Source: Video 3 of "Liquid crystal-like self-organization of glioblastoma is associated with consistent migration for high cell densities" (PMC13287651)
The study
The authors use live imaging of two established (LN229, U138) and two patient-derived (GBM4, GBM10) human glioblastoma lines to test how cell divisions, cell density gradients and overall cell density affect migration and the arrangement of cells.

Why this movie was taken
It is a cell exclusion assay, most likely of untreated GBM10 cells. Cells were seeded inside a confining ring and grown to confluence for 24 h; the ring was then removed, leaving the layer next to empty, cell-free surface. Single panel, phase contrast, no fluorescent marker; grey levels show cell outlines and bright halos. The assay was imaged every 5 min for 60 h, but the movie has only about 255 frames, so its frame interval is unsure. No clock or scale bar; if the whole field is shown, it is roughly 1.2 by 0.9 mm.

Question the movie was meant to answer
What happens to the layer and its edge after the confinement is removed, and how are the cells arranged over time?

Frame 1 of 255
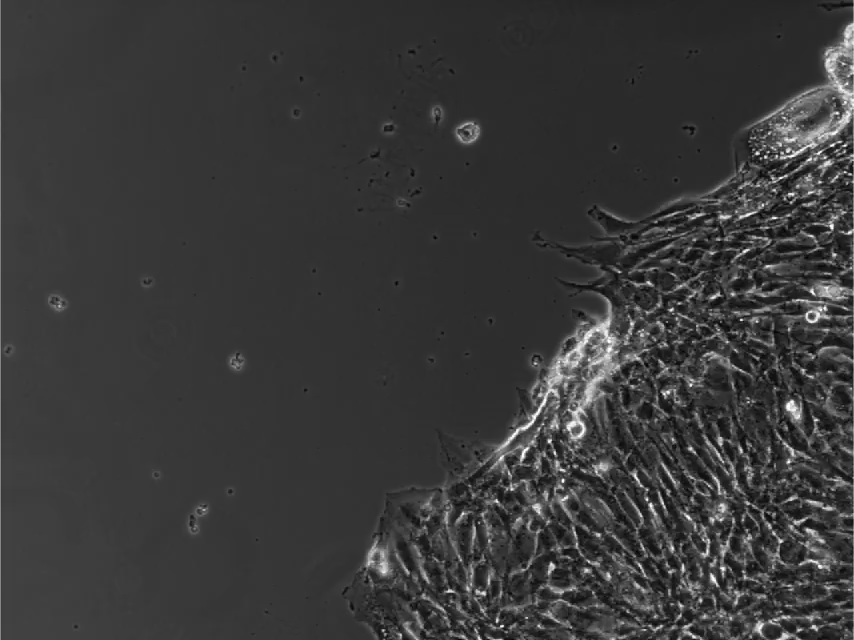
These human glioblastoma cells have grown into a crowded layer that has just lost the ring confining it and now borders bare surface. The line is uncertain: file order points to patient-derived GBM10, but these slender spindle cells do not resemble the polygonal confluent layer that the same order assigns to GBM10, so another spindle-shaped line, such as GBM4, is possible. Glioma cells generally migrate by pushing out actin-driven protrusions, gripping the substrate through integrin adhesions and pulling the body forward with myosin. In a dense layer, neighbours block many of these protrusions, and elongated cells tend to line up by contact. Removing the barrier frees one side, so the experiment asks whether the density step drives the cells outward and how their alignment changes, while division keeps adding cells.

At the start the layer is confluent, and its spindle-shaped cells already form local domains: those along the upper flank lie nearly parallel to the border, whereas many deeper cells point toward it. Outgrowth has begun unevenly. A few edge cells extend tapered processes into the free space, and cells farther down the margin spread thin lamellae. Between them the border is smooth and concave, which hints at tension along it. One stretch is phase-bright, so cells there are probably thick, piled up or partly detached by ring removal. A large, granular cell lies flattened at the upper margin. The few rounded cells could be dividing or dying; one frame cannot tell.

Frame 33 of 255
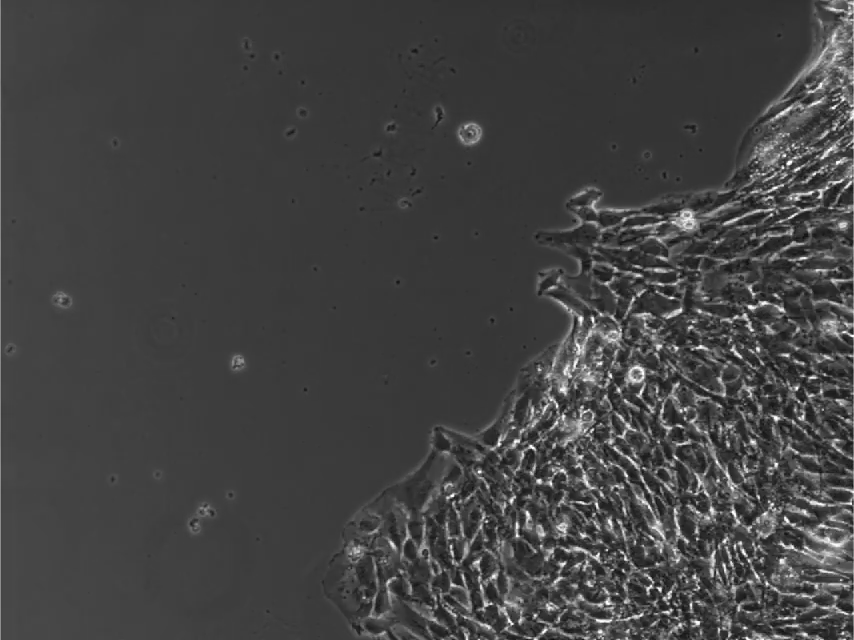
The layer is re-spreading its disturbed edge and starting to move outward, slowly and as a connected sheet. The phase-bright ridge dims steadily until little of it is left, and the bright cells at the top of the border flatten too. Cells probably lifted or heaped by ring removal are re-forming adhesions and lowering onto the substrate. Much of this first outgrowth may therefore be recovery rather than sustained migration.

The lower and middle margin gains roughly 40 µm if the scale is right. The upper tips hardly advance, but broader cell bodies fill in behind them. Likewise, a dark cell body now occupies the tip of the early lamella, which fits protrusion, grip, then body traction. No cell escapes, suggesting that neighbours hold on to the leaders.

Deeper, the cells shuffle and many look shorter and more compact, yet aligned domains persist. A bright doublet in the upper flank is probably a recent division; one cell deeper in stays rounded across many frames, making dying or loose attachment possible.

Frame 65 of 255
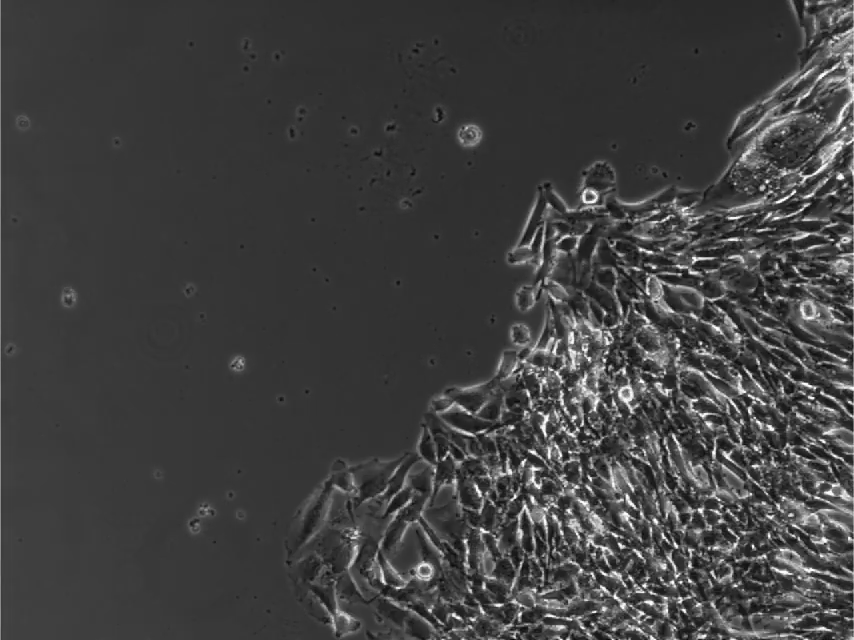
The layer now migrates outward actively: the margin keeps advancing after most of the early flattening, so recovery from ring removal no longer explains the outgrowth. The lower lobe gains about 50 µm if the scale is right, and its cells become long and separated by thin lamellae or gaps. They are spreading faster than cells behind refill the space, while remaining in contact. The concave stretch above also fills in. A mottled, thick patch persists just behind it, so the earlier flattening was incomplete.

At the upper promontory, two cells round up, then one position shows spread, slender cells. This could be mitosis at the front, but daughters cannot be traced. The other becomes two-lobed around frame 55, stretches into an irregular, bright body for a few frames, and then appears as a single tight ball again. That fits a failed or abnormal division, though one daughter could have slipped away beneath its neighbours. The deeper round cell noted before still neither splits nor spreads, which weakens ordinary mitosis for it.

Deeper, cells lengthen and the flank's alignment extends inward as diagonal streams, probably through contact guidance and pull from the edge. Spindle cells now line the outside of the large granular cell, which hardly moves.

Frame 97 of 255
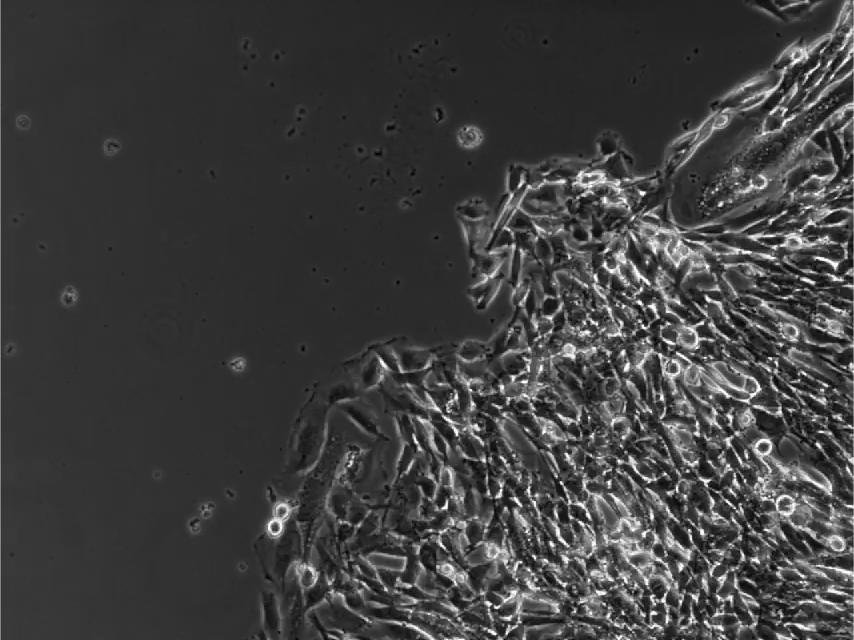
The layer now advances as a connected front that feeds itself from behind. The lower lobe's leading cells first stay ahead of a loose, gap-filled zone; shorter cells then crowd in and largely refill it. Between the lobe and the middle margin, a cleft persists until late, then closes as the two outgrowths merge, showing that leaders can pull apart and still rejoin. Slender cells at the upper promontory reach out by roughly 60 µm if the scale is right, without visibly breaking away.

Division contributes directly: on the lobe's outer edge one cell rounds up at frame 91 and becomes a bright, touching pair at 95, good evidence of mitosis at the front. Rounded cells also multiply deeper in; many are probably mitotic, though some could be dying.

The diagonal streams persist, while smooth openings, or possibly very flat cells, come and go between them, perhaps from stretching. The large granular cell is not as stationary as I said: it elongates and slides toward the promontory, flanked by a strand of spindle cells. It is not the only one of its kind: a second large, granular cell lies stretched along the lobe.

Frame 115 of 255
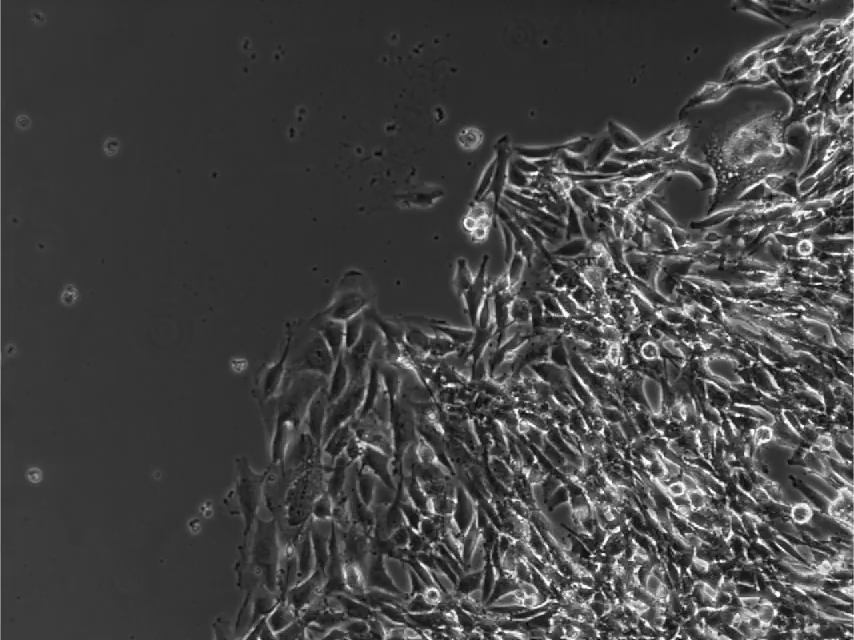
The front is loosening: cells still advance together, but for the first time one leaves the layer. A leader at the promontory's tip loses its last visible contact and then stretches out alone on bare surface, so its traction probably exceeded the hold of its neighbours.

Right behind it, edge cells round up one after another into a cluster of about four bright bodies, most likely two divisions, though loosened or dying cells could look similar. The earlier bright pair on the lobe quickly dims and flattens, supporting my reading of mitosis. Lobe cells lengthen in parallel, and a broad-lamella leader carries its shoulder forward by roughly 100 µm if the scale is right.

The large granular cell pulls in its long body. One lamella retracts, leaving a gap, partly re-spreads, and then the cell becomes compact. The spindle-cell strand outside it opens late, exposing it to free surface. Arc-shaped edges between its anchor points suggest contractile tension, probably from actomyosin.

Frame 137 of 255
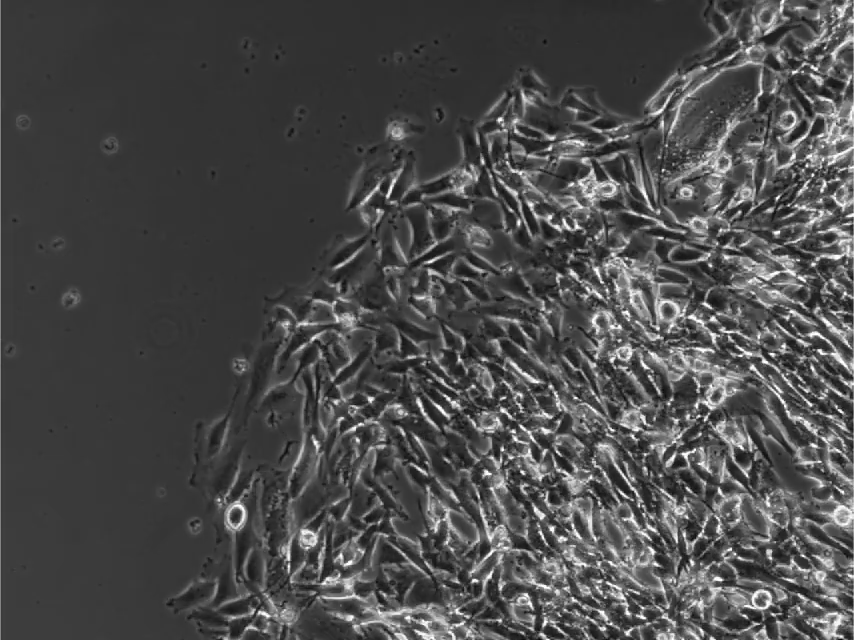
The layer restores its continuity by closing the deep notch between lobe and promontory, turning a stepped border into a nearly unbroken diagonal front. A narrow file of cells grows from the lobe's shoulder, its tip advancing about 170 µm if the scale is right, then cells from both sides bridge its flank and fill the space behind. The escaped cell curves toward this file and is no longer separate once the file arrives, so it was probably recaptured: detachment was brief, not the start of dispersal.

The cluster of four bright bodies dims into spread cells, supporting division. In the lobe, another cell rounds, becomes a doublet and flattens: mitosis again. Along the lobe's outer edge, long cells pull away from those behind, opening a new gap.

The large granular cell's compaction reverses: it re-spreads, the spindle-cell strand reseals outside it, and neighbours mostly fill the opening beneath. Fine parallel lines across it may be stress fibres, consistent with tension.

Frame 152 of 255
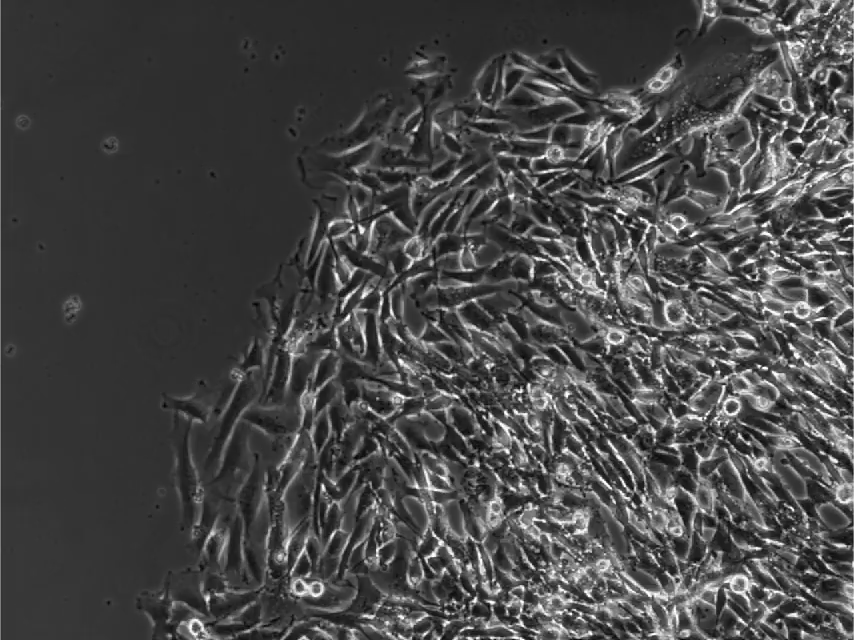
The front keeps advancing as one connected sheet, fastest where the file bridged the notch: cells fan out from its tip, gaining about 80 µm if the scale is right, while the diagonal margin below moves much less. A cell at the tip now looks nearly detached, so escape may be starting again. Along the lobe, leaders stretch nearly parallel to the margin, and cells spread into the gap behind them, subdividing it. As before, leaders open space that followers then occupy.

The large granular cell moves as a whole: it extends a broad lamella toward the promontory, then narrows into a long wedge, which suggests polarised protrusion with contraction of its sides. The space opening beneath it is gradually broken up by neighbours. Its outer strand of spindle cells opens again; within it, cells round up and one bright doublet appears, probably a division, which could have weakened the strand.

Division also works right at the front: on the lobe's outer edge a rounded leader splits into a pair at frame 140, and within about six frames both bright bodies have given way to spread, slender cells. At the lobe's base, a cell stays round through several frames and then becomes a doublet, good evidence of mitosis. Deeper streams persist.

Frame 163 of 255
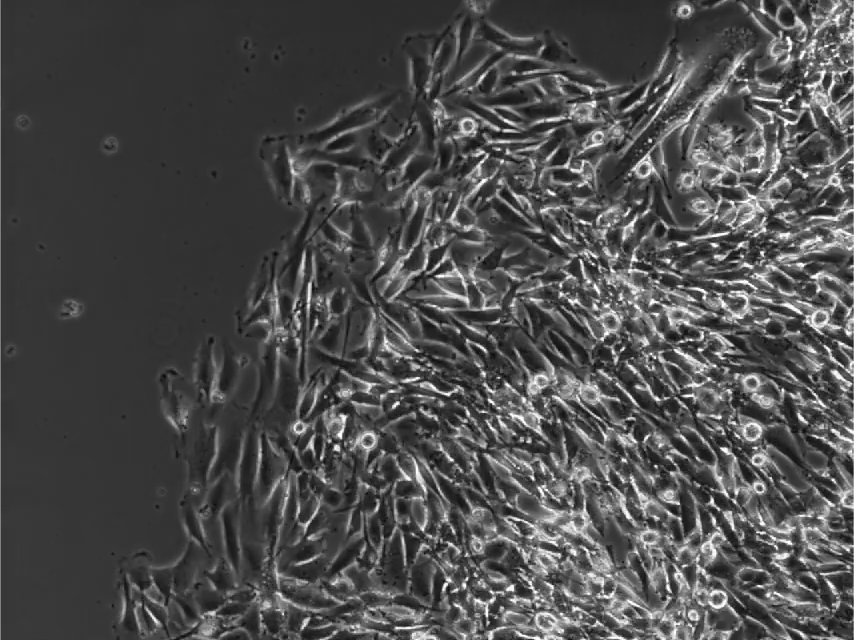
The layer tears open beneath the large granular cell while its outer front keeps advancing. I said neighbours were breaking up that space, but their bridges fail: slender cells still cross it early on, then vanish as bridges, and the openings merge into one rounded hole. Bright, rounded or heaped cells collect in and beside it, probably bridging cells that lost adhesion and recoiled, though mitosis or death is possible for some. The hole's smooth arc edge suggests tension, and it later becomes a crescent running along the granular cell. That cell contracts sideways from a wedge into a narrow rod; whether this pulled the hole open or followed the loss of neighbours is unclear.

At the promontory, followers fill in around the nearly detached tip cell, so it stays linked while the front gains about 60 µm if the scale is right. The doublet at the lobe's base dims and flattens, supporting mitosis. The lobe's outer leaders shorten and keep only thin contacts.

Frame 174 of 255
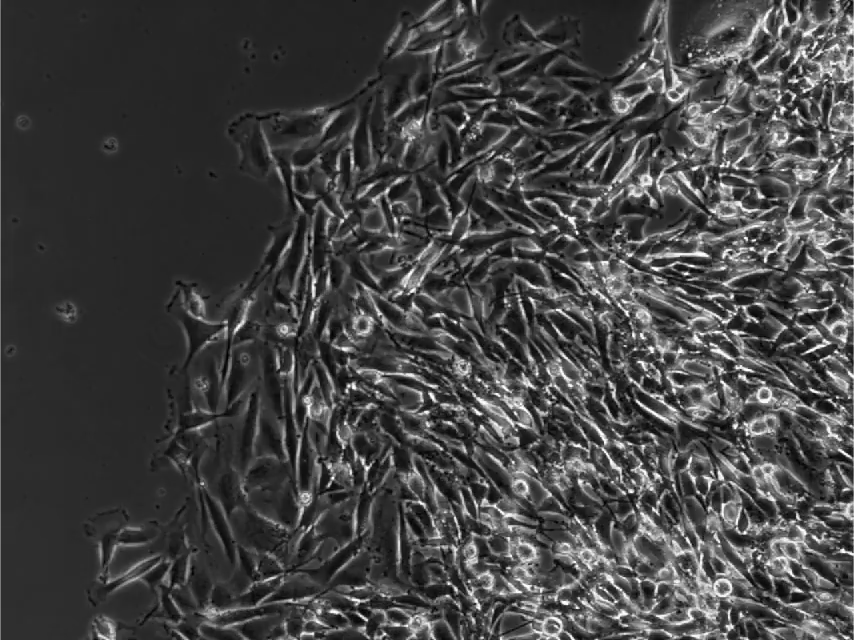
The layer heals its internal tear while the outer front keeps moving. Spindle cells push into the crescent from its sides and base and break it into small spaces, until only a narrow gap remains at its lower end. Fewer rounded cells remain there, so some probably re-attached and spread, though I cannot trace them.

The large granular cell narrows its rear to a thin, granule-marked tail, then pulls it in, leaving a broad, flatter body near the free margin. That fits rear detachment and myosin-driven retraction, and neighbours take over its track. Because the tear closes while this cell still contracts, its pull alone is unlikely to have held it open. Beside the tail, a round cell becomes a bright doublet: probably mitosis.

The promontory's tip gains about 50 µm if the scale is right. A lobe leader instead slides roughly 120 µm along the margin toward the promontory, ending as a broad, triangular cell that stays linked. The zone behind it remains loose.

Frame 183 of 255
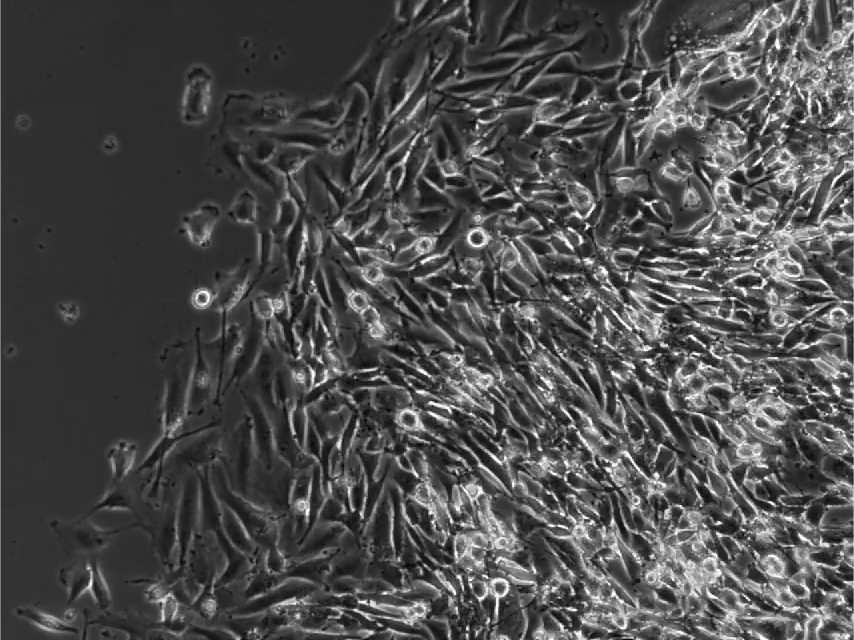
The front is now shedding leaders, so dispersal has begun in earnest, though only for a few cells. The triangular leader stretches toward the promontory until its rear link fails, then continues alone as a short, compact cell, about 110 µm from its start if the scale is right. A bright, round cell appears where its tail was, either a neighbour entering mitosis or one that lost its grip. The promontory's tip cell then contracts, brightens and ends up separate, leaving a broad, flat cell as leader. Shortening around each break fits contractile recoil once cell contacts give way; recapture remains possible.

Inside, the healing I described did not hold: the remaining gap widens back into a large opening, stranding rounded and poorly spread cells within it. Its smooth, curved rim suggests tension, and a second opening forms nearer the large granular cell, which barely moves. Outward pull probably still thins this region faster than followers and divisions refill it. Deeper streams stay aligned.

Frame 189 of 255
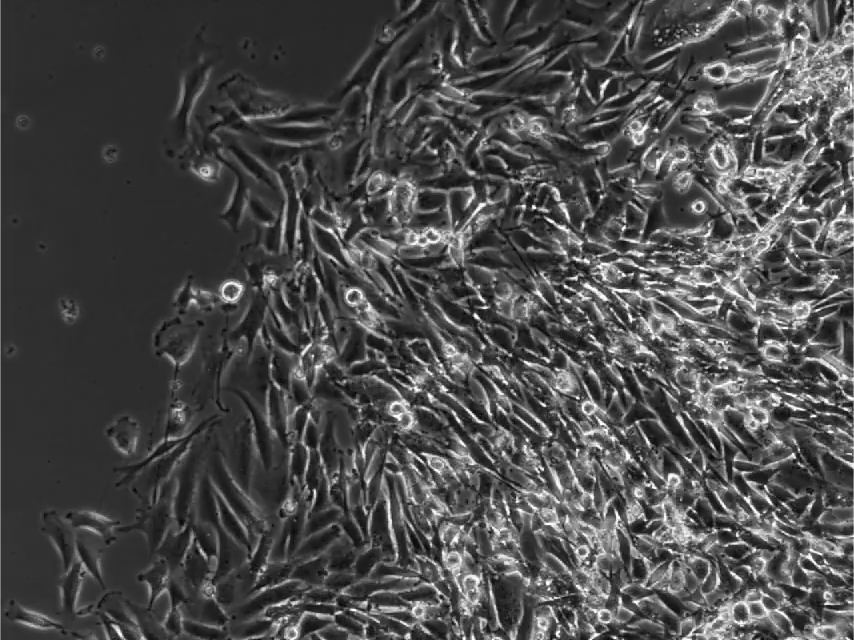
The front takes back its shed leaders, so "dispersal has begun in earnest" was too strong: these breaks are again reversible. The escaped tip cell re-spreads from a compact block into a long spindle whose rear now appears to touch the promontory. The former triangular leader travels about 75 µm toward the promontory, if the scale is right, rounding up as it reaches the edge cells. New contacts have probably re-formed, but rounding could loosen its hold. The bright round cell left behind it lengthens, splits into a pair at frame 185 and gives rise to at least one small spread cell beside the edge. It was therefore in mitosis while almost free of the layer, so detachment does not stop division. The adjacent edge cell then rounds up tightly, perhaps to divide next. Farther down, a leader fans out a broad lamella.

Inside the layer, two persistently round cells each become bright doublets, good evidence that division keeps adding cells.

Slender and rounded cells begin to partition the large opening, reducing its clear area, but one stranded cell shrinks from poorly spread to a tight ball, probably losing adhesion. The second opening stays wide as the granular cell shifts toward the promontory.

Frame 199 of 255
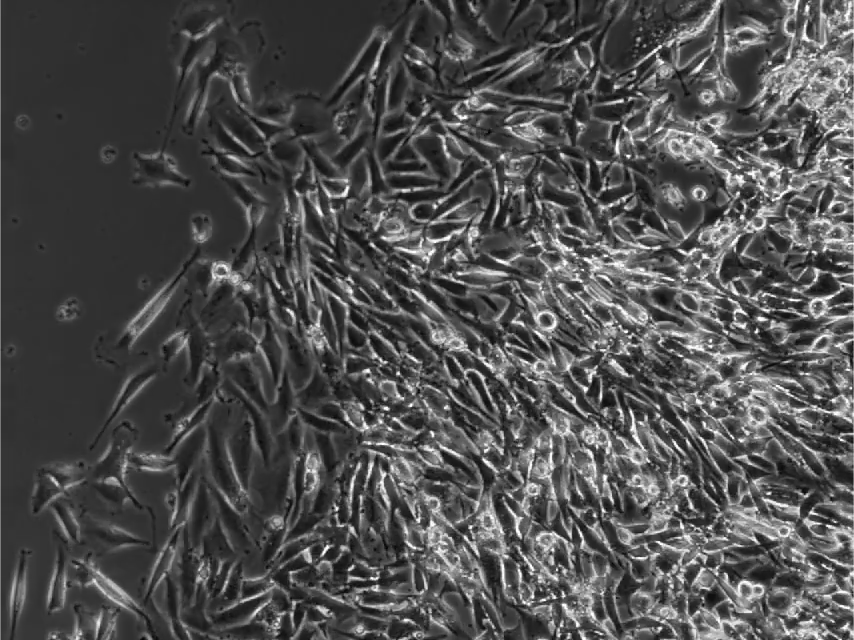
The front loosens along more of its length, releasing polarised spindle cells while others keep only thin links. The promontory's tip moves outward by roughly 70 µm if the scale is right, then a thin strand stretches between it and a small spread cell left outside the edge. That cell may be the former triangular leader re-spreading, so its recapture now looks weaker. Farther down, the broad-lamella leader narrows into a long spindle, and an already separate cell elongates likewise, probably concentrating protrusion and traction along one axis. More gaps separate the lobe's outermost cells.

The round edge cell becomes a doublet, so it was in mitosis; the two interior doublets dim and flatten as daughters re-spread.

Inside, neighbours refill part of the large opening, but its fragile bridges fail again and two compartments merge. The tight ball stays poorly attached while rounded cells cluster on the rim. Spindle and rounded cells enter the second opening. Deeper streams persist.

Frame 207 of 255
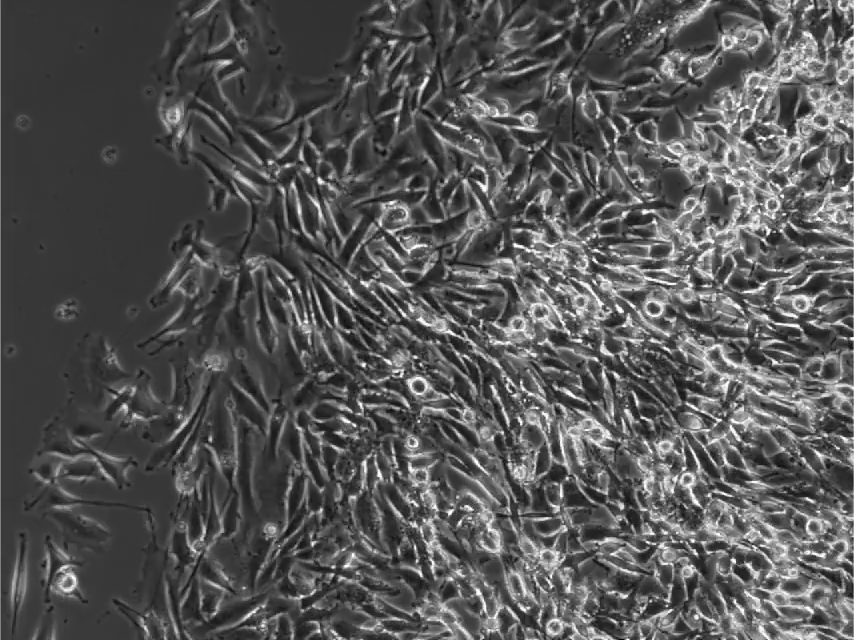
The front takes back some loosened cells while a group of leaders stays only partly linked, so dispersal remains reversible. The small spread cell beyond the promontory lengthens along its thin strand and rejoins the edge; a cell there then rounds up, for mitosis or from weakened grip. Below it, the separate long spindle shortens and re-spreads with a broad lamella, and the spindle beside it joins nearby leaders. They form a loose outer network separated from the lobe by bare surface, apart from thin links such as one long tail, so contact seems to hold between leaders even where the sheet thins. Farther down, a leader rounds while thin processes stay anchored, probably retraction fibres of a cell entering mitosis.

Inside, neighbours advance into the large opening from its promontory side and reduce it to a smaller gap; its poorly attached cells move toward the rim, where rounded cells still crowd. Earlier bridges failed, so this closure may not last. The opening by the granular cell narrows but persists. Deeper, spindle cells refill a looser patch and extend the aligned stream.

